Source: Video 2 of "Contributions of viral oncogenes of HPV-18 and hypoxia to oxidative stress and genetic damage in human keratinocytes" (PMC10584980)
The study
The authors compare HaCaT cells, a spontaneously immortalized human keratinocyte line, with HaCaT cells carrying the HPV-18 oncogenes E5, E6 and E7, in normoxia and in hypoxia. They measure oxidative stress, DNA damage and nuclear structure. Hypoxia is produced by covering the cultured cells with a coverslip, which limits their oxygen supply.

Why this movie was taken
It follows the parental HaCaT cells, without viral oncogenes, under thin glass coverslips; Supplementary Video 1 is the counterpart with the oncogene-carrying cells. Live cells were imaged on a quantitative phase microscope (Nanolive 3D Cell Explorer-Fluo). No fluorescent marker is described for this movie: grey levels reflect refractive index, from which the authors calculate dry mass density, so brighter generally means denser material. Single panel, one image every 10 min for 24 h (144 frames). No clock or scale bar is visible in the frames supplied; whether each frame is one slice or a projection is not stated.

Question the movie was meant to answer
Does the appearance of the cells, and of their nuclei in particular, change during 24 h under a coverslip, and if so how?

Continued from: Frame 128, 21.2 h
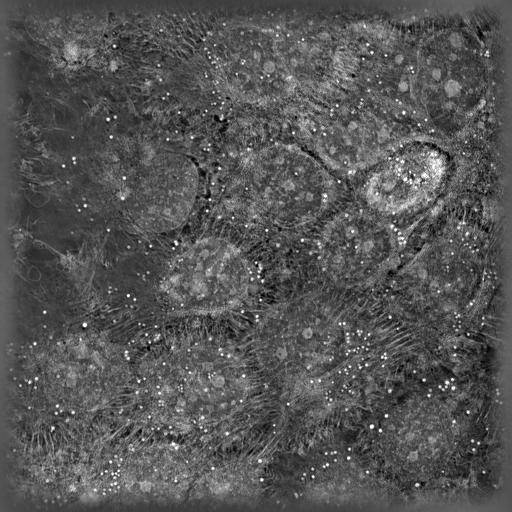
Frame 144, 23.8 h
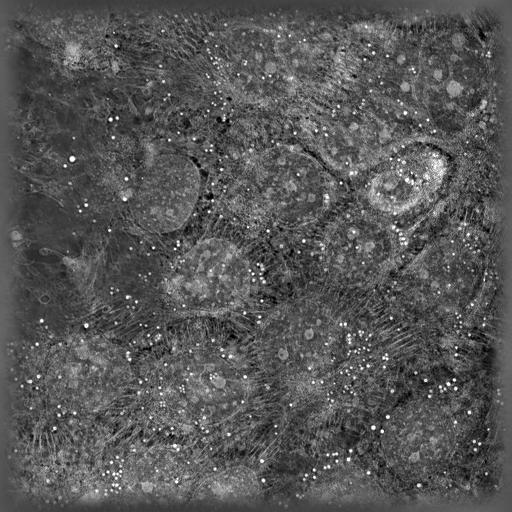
The keratinocyte sheet stays motionless to the end: over 2.6 h cells keep their outlines, clefts, retraction strands and even droplet groups, apart from a brief waver of focus around 21.5 h. This continues the arrest established by about 16.5 h. Failure of ATP-driven transport and contraction under low oxygen is one possible cause, but acid build-up or loss of viability without lysis would look the same, and only restoring oxygen could show whether it is reversible.

The droplet-bearing cell stays rounded, its nucleolus clear inside the paler centre. The left-central and lower-right nuclei gain sharper outlines, probably by refocusing. Dense droplets are now about ten times as numerous as at the start, over 300 across the sheet, although sharper focus accounts for part of the latest rise.

Nuclei keep compact nucleoli and none has shrunk, collapsed or fragmented. Compared with the first 14 h, however, the nucleoplasm of every nucleus that could be followed is coarser and no longer clearly less dense than the surrounding cytoplasm. Over 24 h both the cells and their nuclei have therefore changed: borders retracted first, then movement stopped as chromatin or nuclear protein coarsened. Focus affects the size of the nuclear change, and relative density is not a calibrated mass.

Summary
HaCaT keratinocytes form a sheet by balancing actomyosin tension against junctions and adhesion to glass. The coverslip should limit oxygen while their mitochondria consume it, but oxygen was not measured here. At 0 h the sheet was nearly confluent, with smooth interphase nuclei and compact nucleoli. From about 4 h the sheet glided unevenly while clefts repeatedly opened and partly re-covered, so junctions remodelled rather than failing together. One droplet-bearing cell shortened (4 to 5.7 h), paused and broadened, contracted again (8.8 to 11.2 h) and became a dense oval by 14.5 h, probably through cortical contraction; a second changed more mildly. The large upper nucleus carried a pale lobe from the start, which only changed shape. Dense droplets multiplied from about 8 h. The main event came at 14.5 to 16.5 h: after a slight drawing together of the sheet, movement of cells and organelles stopped everywhere and nuclei turned mottled and relatively denser. Both changes lasted to 23.8 h. That fits energy failure, but also acidosis or death without lysis. I saw no mitosis or apoptotic fragmentation.

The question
Yes, cells and nuclei both change. Clefts and toothed borders develop (5.7 and 8.8 h), one cell rounds and becomes denser (8.8 to 14.5 h), and motion ends by about 16.5 h. For the first 14 h most nuclei keep smooth, low-density nucleoplasm. Between 14.5 and 16 h all seven nuclei followed become coarser and lose their low density relative to nearby cytoplasm, while nucleoli remain. The extra blur at 17.0 h was defocus and cleared by 17.2 h, but the mottling did not. Focus and uncalibrated grey levels limit how large this change is. In HeLa cells ATP depletion compacts chromatin (PMC3694102), and a related coverslip chamber also acidifies HaCaT cultures (PMC9755289), so without an uncovered control or oxygen readings the changes cannot be assigned to hypoxia alone. The oncogene-carrying cells in the companion movie also lose motion under a coverslip, more gradually from about 10 h, so arrest is not special to parental cells.

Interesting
First, arrest and nuclear mottling coincide within about two hours. A common energy failure is the simplest guess; death with protein aggregation is the main rival. I am confident of the coincidence, much less of the cause. ATP, pH and viability sensors with a histone label, and coverslip removal to test reversal, would tell.

Second, small dense droplets rise from about 30 at 0 and 8 h to about 80 at 12.5 h, 120 at 14.5 h and over 300 at 23.8 h. Lipid storage is likely, as in hypoxic cancer cells (PMC5739538). I am confident that they increase, as the early rise occurs at steady sharpness, but less that they are lipid. BODIPY staining through z-stacks, with inhibitors of lipid synthesis or uptake, would test this.

Third, neighbours wrap the rounded cell in a thin, smooth edge from about 15 h. This could be early extrusion stalled by the arrest, partial engulfment or just neighbours filling space. Confidence in any of these is low. Membrane and E-cadherin labels in three dimensions, with ROCK inhibition, would separate them.

